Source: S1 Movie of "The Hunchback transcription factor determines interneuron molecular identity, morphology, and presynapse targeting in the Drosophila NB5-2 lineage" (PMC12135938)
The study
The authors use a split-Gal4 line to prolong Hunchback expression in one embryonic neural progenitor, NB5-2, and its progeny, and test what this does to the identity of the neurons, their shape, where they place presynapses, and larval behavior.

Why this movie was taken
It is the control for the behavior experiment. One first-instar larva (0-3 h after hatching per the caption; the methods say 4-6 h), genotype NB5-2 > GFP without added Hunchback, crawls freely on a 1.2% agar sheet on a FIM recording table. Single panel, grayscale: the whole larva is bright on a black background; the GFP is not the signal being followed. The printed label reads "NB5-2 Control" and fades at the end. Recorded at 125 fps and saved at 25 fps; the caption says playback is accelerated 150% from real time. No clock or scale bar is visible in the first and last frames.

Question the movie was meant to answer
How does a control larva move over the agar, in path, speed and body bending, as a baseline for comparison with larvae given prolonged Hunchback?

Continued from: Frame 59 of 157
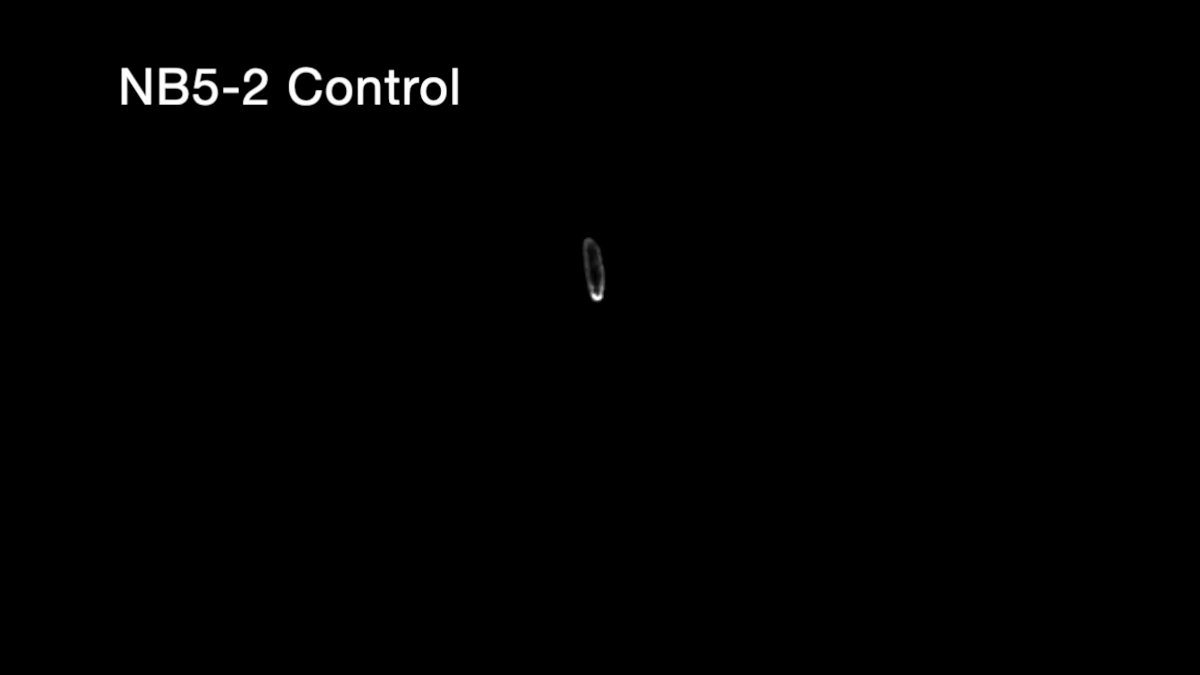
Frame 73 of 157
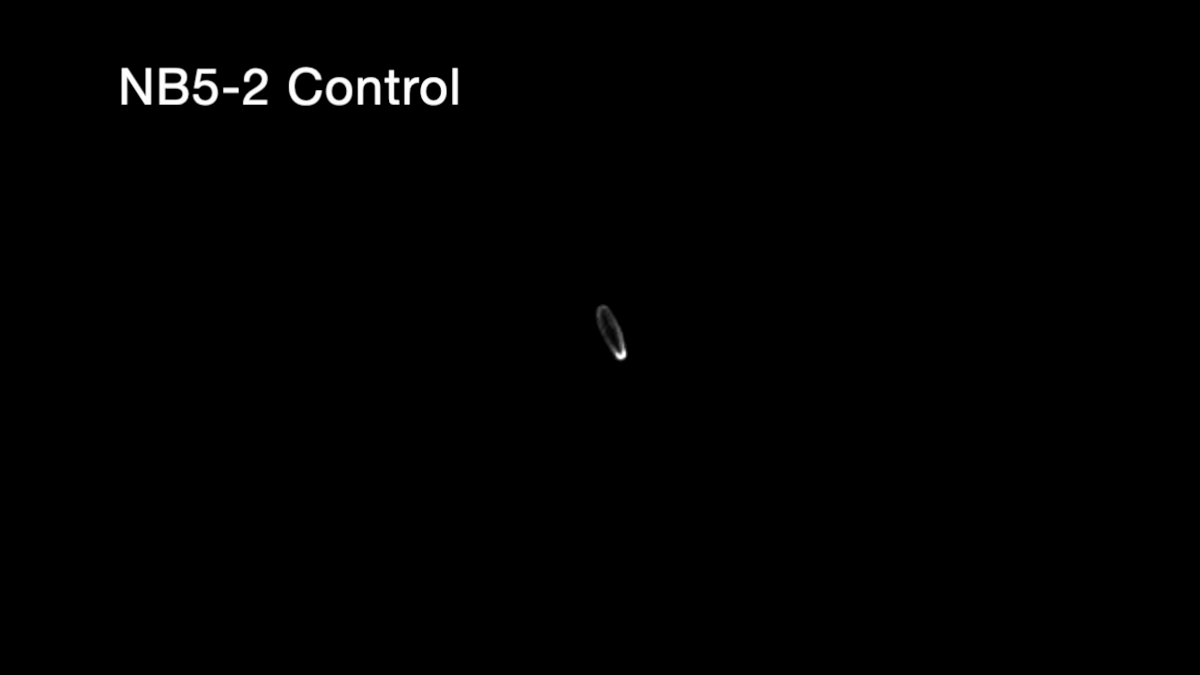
The larva first gathers its rear, then turns gently without losing pace. In the first step the tail advances more than the head and the body shortens by about 6 percent. This fits rear segments contracting while the front grips. The body then lengthens again several times as the head reaches forward, and shortens as the tail follows, at intervals of two or three frames. These are probably successive strides, about five of them, each carrying the animal a little under a fifth of its length.

Contact narrows to a compact patch at the head tip, and the tip shifts slightly to one side of the body line. The rest of the body follows, and the axis rotates by about 15 degrees, mostly in the second half. The body never forms a strong arc. Slightly stronger contraction on the inner side of the front segments, repeated over several strides, probably draws the larva round.

Head and tail each cover about one body length, at or slightly above the earlier pace. A gentle turn like this therefore runs together with crawling, unlike the sharper bends that slowed it.

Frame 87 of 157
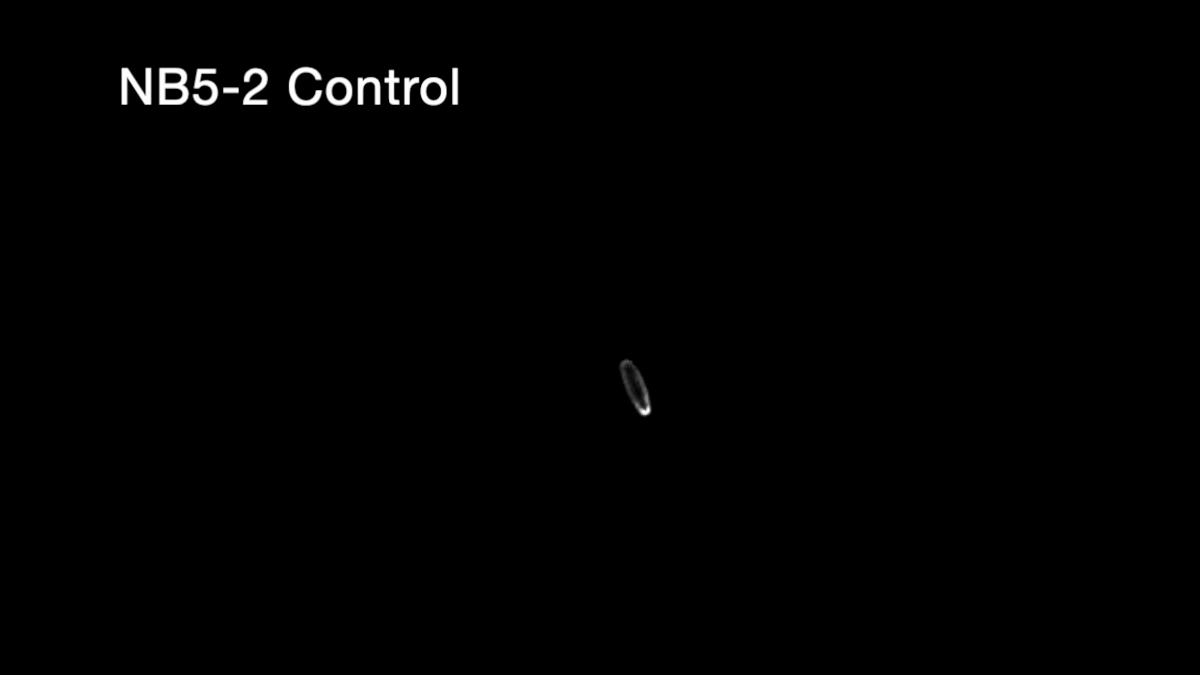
The larva holds its new heading and goes on crawling, so the turn has finished rather than developing into a circling path. Head and tail both advance a little over nine-tenths of a body length, close to the earlier average. The axis swings a few degrees to one side and returns almost to its starting angle, probably through small left-right differences in front-segment contraction that cancel out.

Progress comes in strides. Every two or three frames the head moves ahead of the tail and the body lengthens by about 5 to 8 percent; the tail then gains and the length returns. Between these steps both ends almost stop. This fits front extension followed by rear pull-up, with a brief grip in between. About five such cycles fit in the interval, with no sustained slowing, so the crawling rhythm probably continues steadily. The frames are too widely spaced to follow the wave inside a single stride.

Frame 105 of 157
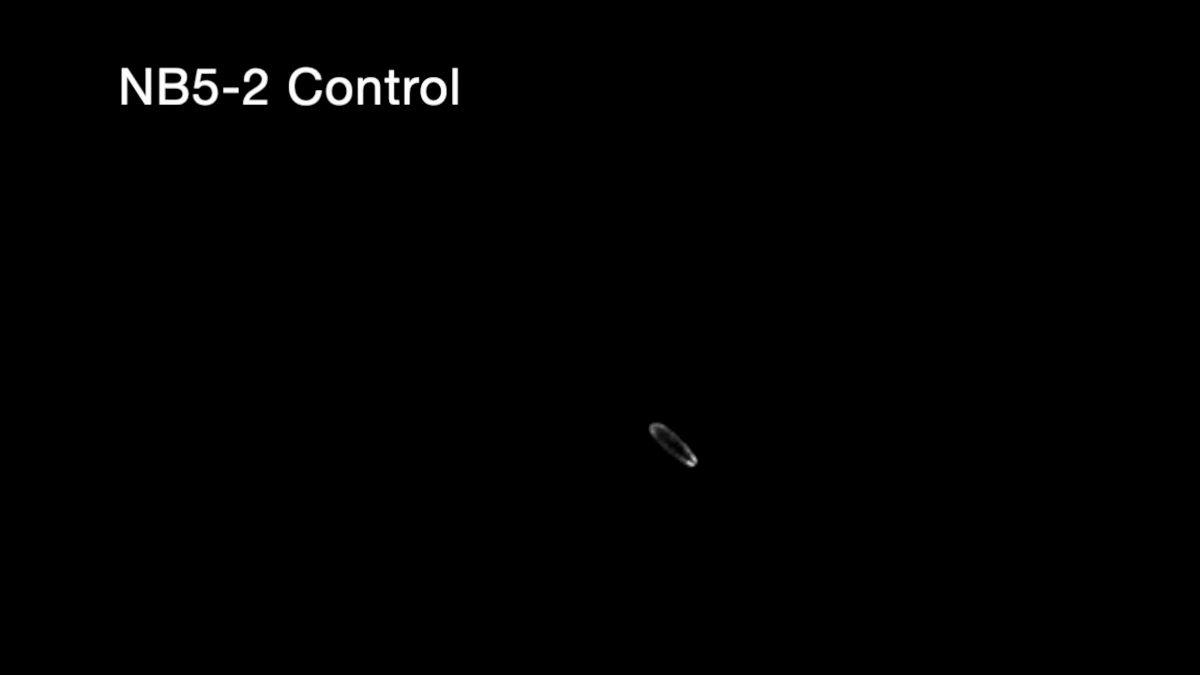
The larva makes its sharpest turn so far, with the head leading, and its crawl slows markedly. It first crawls on along the old heading, and the axis rotates only a few degrees. The front segments then swing quickly to one side, curving the body into a distinct arc. During the swing the head moves largely sideways, while the tail advances irregularly along the old line. Stronger muscle contraction on the inner side of the front segments probably drives this bend.

Forward pace falls to little more than half around the swing, and the regular stride rhythm is interrupted. Peristalsis therefore probably weakens or skips while the front bends, as in the two earlier bends that slowed the animal, although it never clearly stops. In other studies, larger and faster head sweeps go with inhibited peristalsis (PMC5117870).

Contact at the head dims by about a fifth and spreads along the outer flank as the head swings, and stays dimmer to the end of the interval. The head may loosen its grip to move sideways, but a slight roll could look similar, and the lasting change shows that dimming is not confined to the swing.

The body next extends and straightens on the new line, then shortens by about 6 percent as the tail catches up, fitting front extension followed by rear pull-up. The axis ends about 25 degrees from where it began. Head and tail each cover about 1.1 body lengths.

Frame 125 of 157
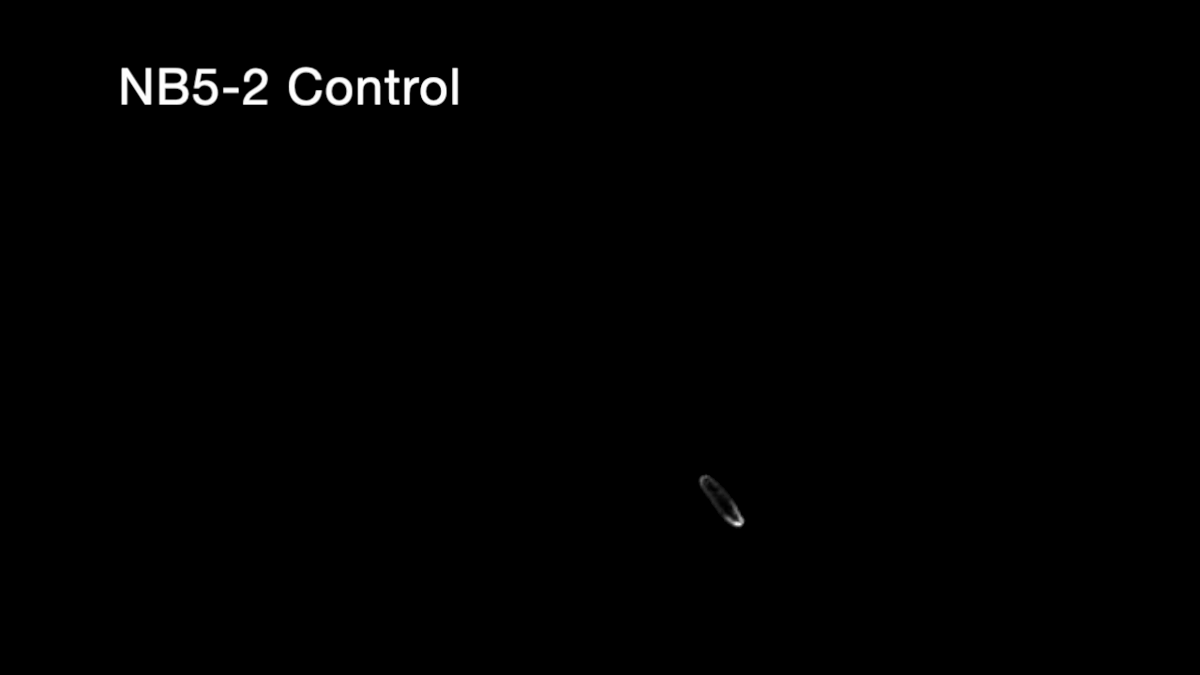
The larva makes another head-first turn, now back toward the opposite side, and slows again as it bends. It first crawls almost straight, finishing the previous turn. Its front segments then bend sharply the other way and arc the body. The rear falls into line and the body straightens, with the axis turned back by roughly 10 to 13 degrees. Stronger contraction has therefore probably switched to the other side of the front segments. The pace falls to about half while the bend forms, then recovers as the body straightens. The tail still advances, so crawling probably weakens or slows during the bend without stopping.

Contact at the head is still dim and patchy as the bend begins, then becomes brighter and more compact as the body arcs. This is unlike the sharp turn, where contact dimmed as the head swung. It weakens the idea that the head must loosen its grip to swing, although a brief release could be missed.

Late on, the head outpaces the tail and the body lengthens by about 7 percent or more within a stride, fitting front extension. The head tip turns slightly back and contact spreads along one flank, probably another small steering correction. Head and tail each cover about 1.1 to 1.2 body lengths, at a slightly reduced average pace.

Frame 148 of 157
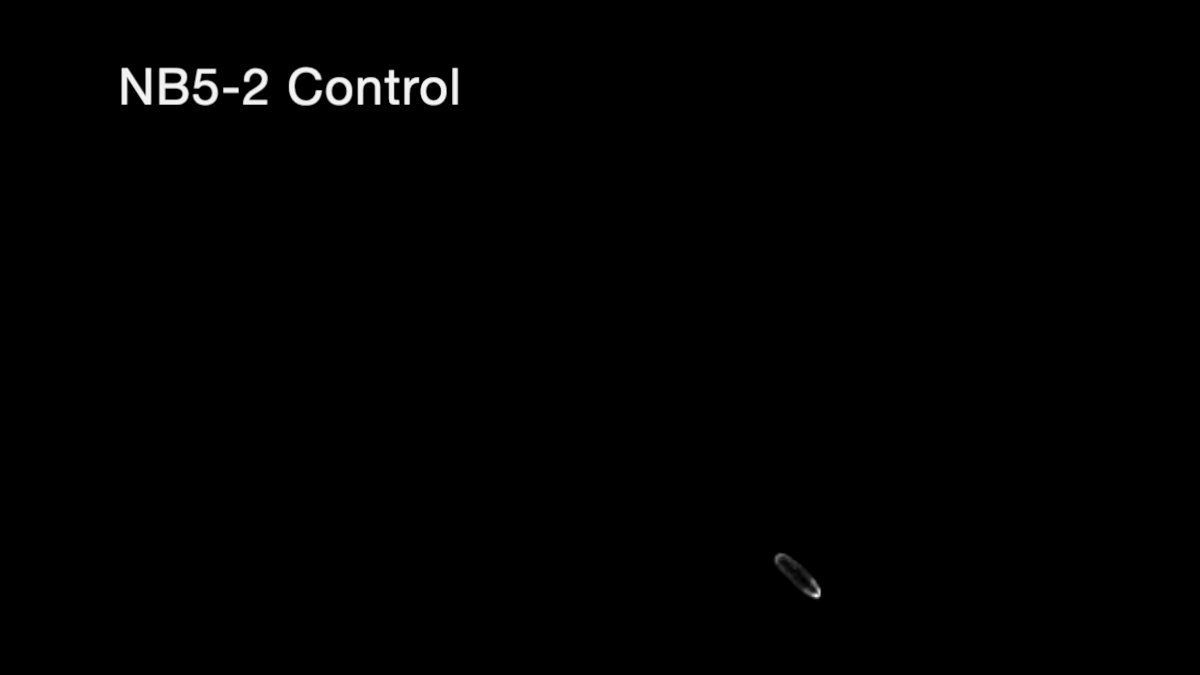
The larva first gathers its rear, then lets its body follow the small steering correction its head had begun. Early on, the tail advances slightly more than the head and the body shortens by about 5 percent, fitting rear pull-up while the front grips. Bright, compact contact at the head tip supports that reading. The axis then rotates gradually by about 5 to 8 degrees and the body straightens, probably as stronger front contraction on one side gives way to nearly balanced contraction.

Head and tail each cover roughly 1.7 body lengths, in about eight strides, so full pace has returned after the last bend. In the final step both ends almost stop, as they have done between quick steps throughout, so this is probably part of a stride. The head tip has reached the edge of the field.

Across the movie so far, this control larva crawls persistently forward with mostly shallow, head-led turns and no clear reversal or long stop. It slows to roughly half pace in its stronger bends and then recovers. That suggests its propulsion and steering circuits interact, though one animal is only an example of the baseline.

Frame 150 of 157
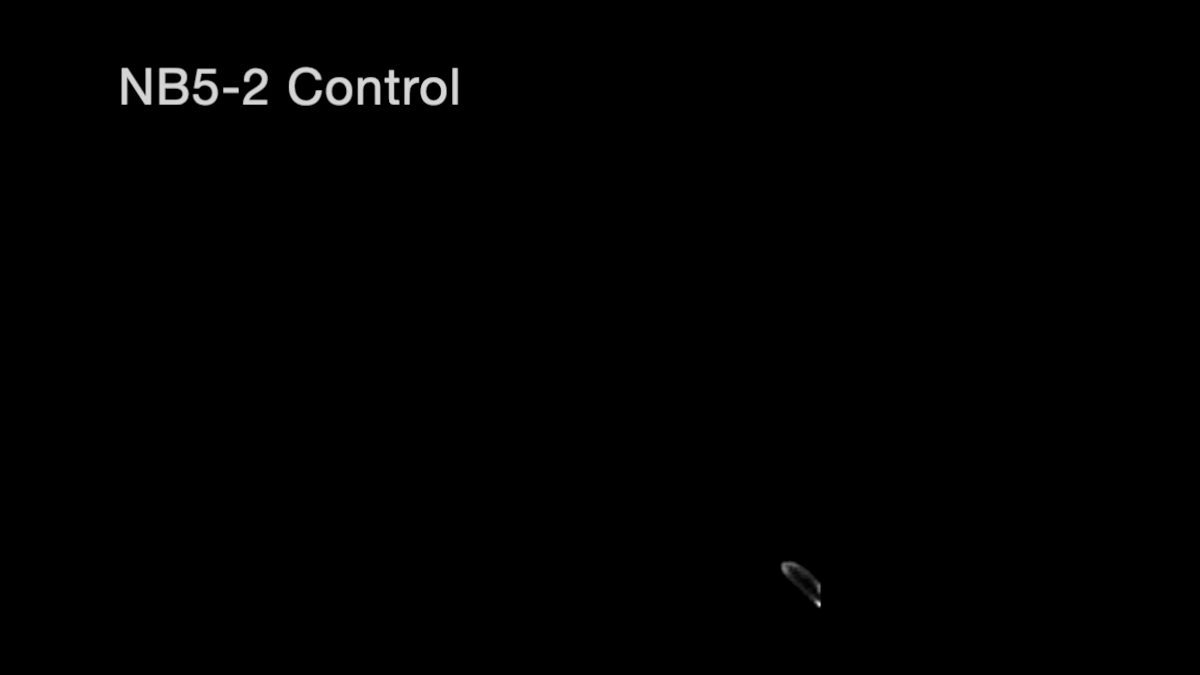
The larva keeps crawling forward and carries its head out of the recorded area. The tail advances by a little under a fifth of a body length, in two similar steps along almost the same heading. Rear segments are therefore still being pulled up and moved forward, probably by continuing contraction waves, although none can be resolved. This pace is near or slightly above the earlier average, so the slowing noted before was brief at most and not the start of a stop.

The front now ends in a straight cut at the field edge, so the apparent shortening is not a contraction. Head extension, front bending and total length can no longer be judged. The remaining bright point is where one flank meets that edge, and need not mark grip at the head. The rear stays about as bright as before while the label fades, so its contact with the agar shows no sign of weakening; the larva as a whole looks dimmer because its bright front has left.

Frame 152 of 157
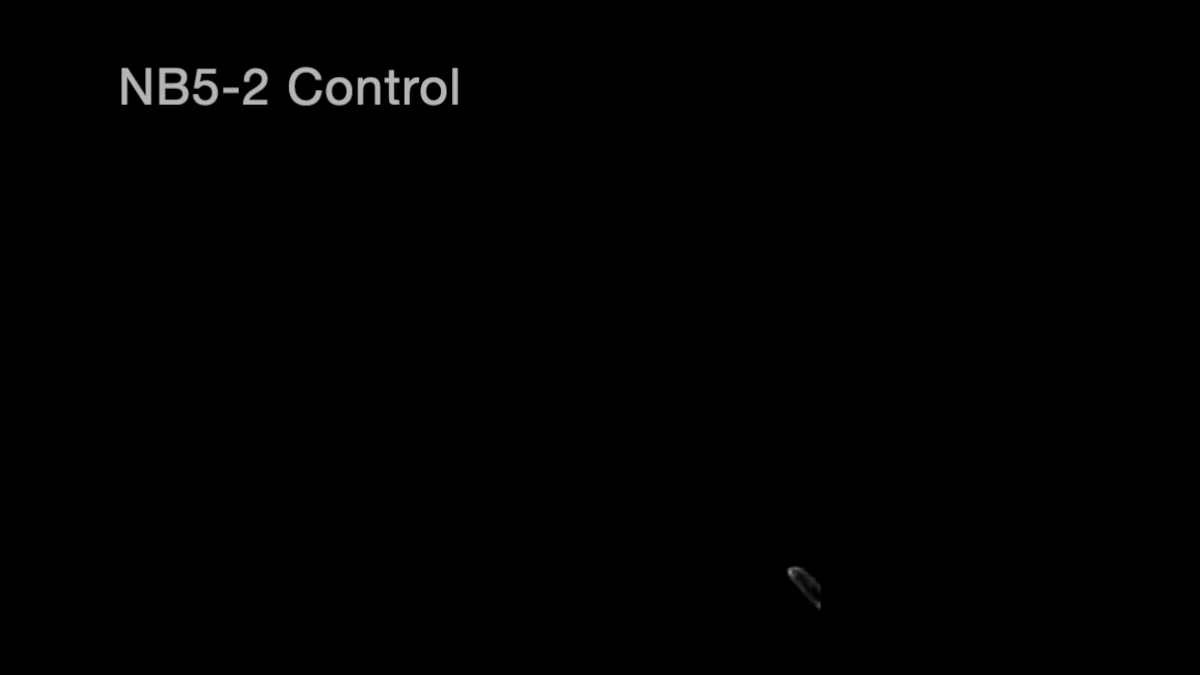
The larva continues to draw its rear forward, so crawling goes on as more of the front leaves the field. The tail tip advances by a little over a tenth of a body length along almost the same heading, the second step about twice as large as the first. This is somewhat less than over the previous interval of the same length, but the difference is only a few percent of body length and does not show real slowing. Rear segments are probably still contracting and releasing the agar in turn, although neither a wave nor a stride boundary can be resolved.

The bright point on one flank at the field edge has dimmed strongly, while the rear keeps nearly the same brightness. Most likely the brighter front stretch of body wall has been carried out of view, though lighter contact with the agar at that flank is possible. The visible rear stays nearly straight, with no sign that it is being drawn into a new turn.

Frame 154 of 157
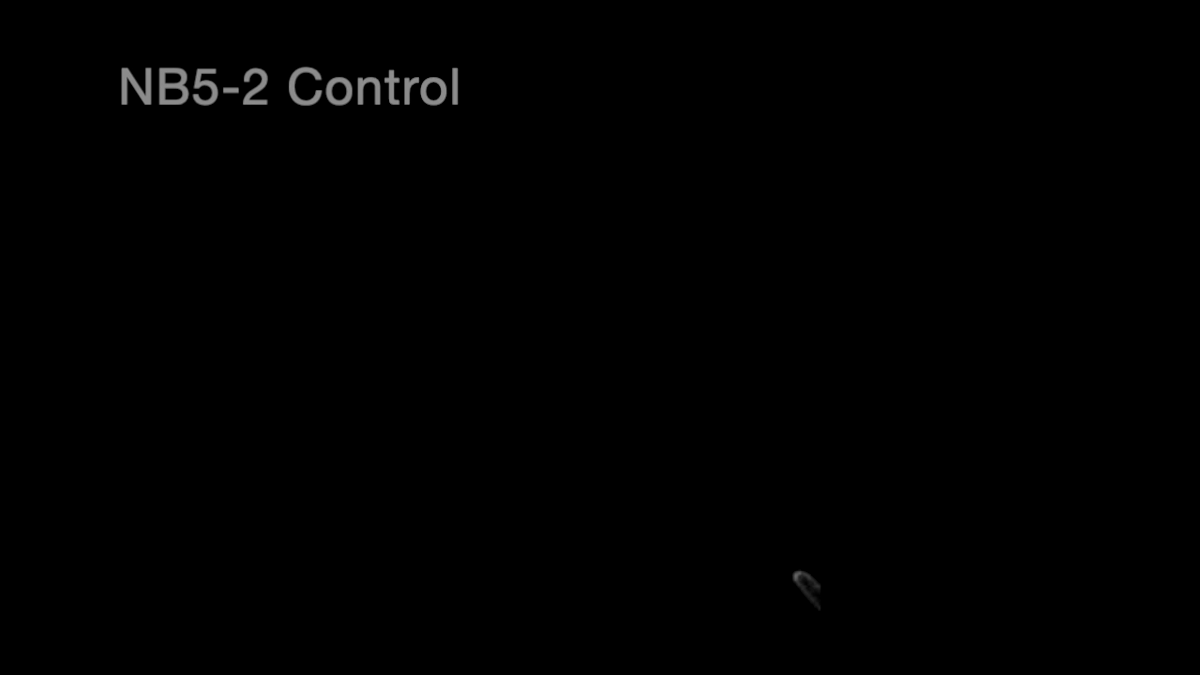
The larva still pulls its rear forward along the same heading, but less evenly than before. The tail tip advances by roughly a tenth of a body length overall, with most of that movement coming first and very little afterwards. The total is similar to the previous interval, so the crawl has not clearly slowed.

A quick tail advance followed by a hold would fit the stride cycle, and matches the alternation seen earlier in the movie. In other studies of forward crawling, the tail is lifted and moved at the start of a stride, then planted while the contraction wave travels toward the head. That reading remains probable rather than certain: the front is out of view, no wave can be resolved, and uneven frame timing could contribute.

The visible rear remains nearly straight, giving no sign of a new bend. It is only slightly dimmer than before, although the label fades steadily, so its contact with the agar has not clearly changed.

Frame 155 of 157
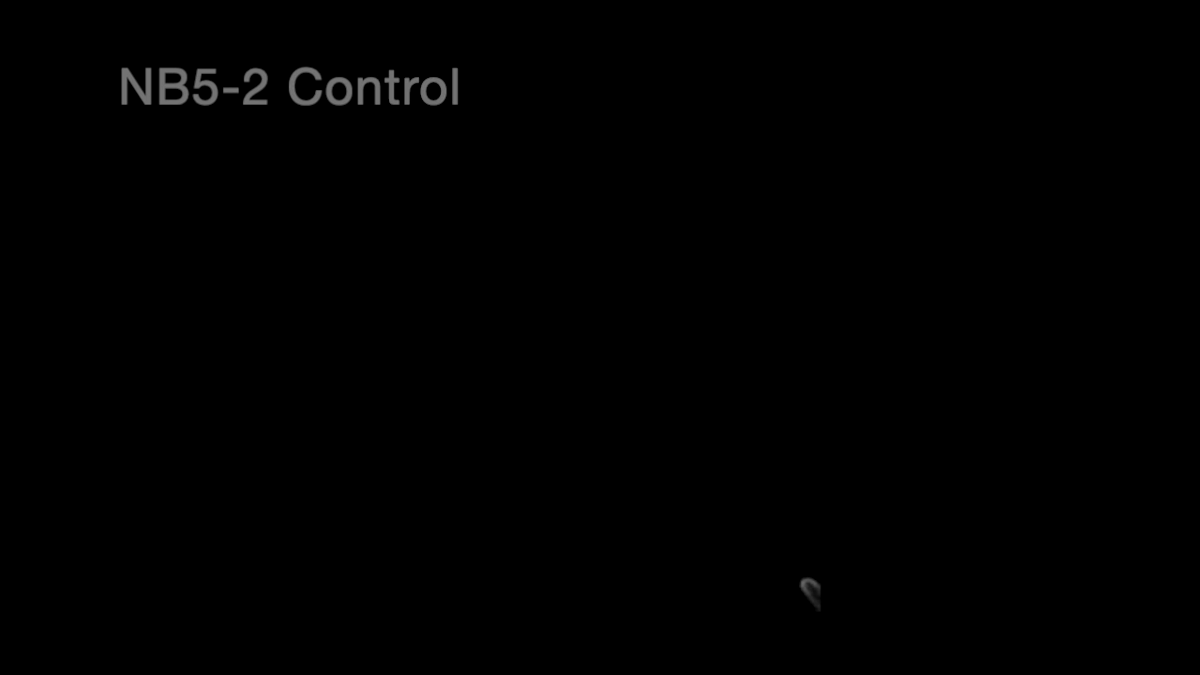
The larva pulls its rear forward again after the brief hold, so that hold was not the start of a stop. In a single frame step the tail tip advances by about a sixth of a body length, more than over the whole previous two-frame interval, and along almost the same heading. Rear segments have therefore probably contracted and released the agar once more, as a new wave of contraction would make them do.

The advance is close to the length of one stride earlier in the movie. A hold followed by such a step fits a planted tail being lifted at the start of the next stride, as described in other studies. Uneven frame timing could contribute, and no wave can be seen in the short piece of rear still in view. That piece is now too short to judge bending. It has not dimmed with the label, so contact at the rear seems to be maintained.

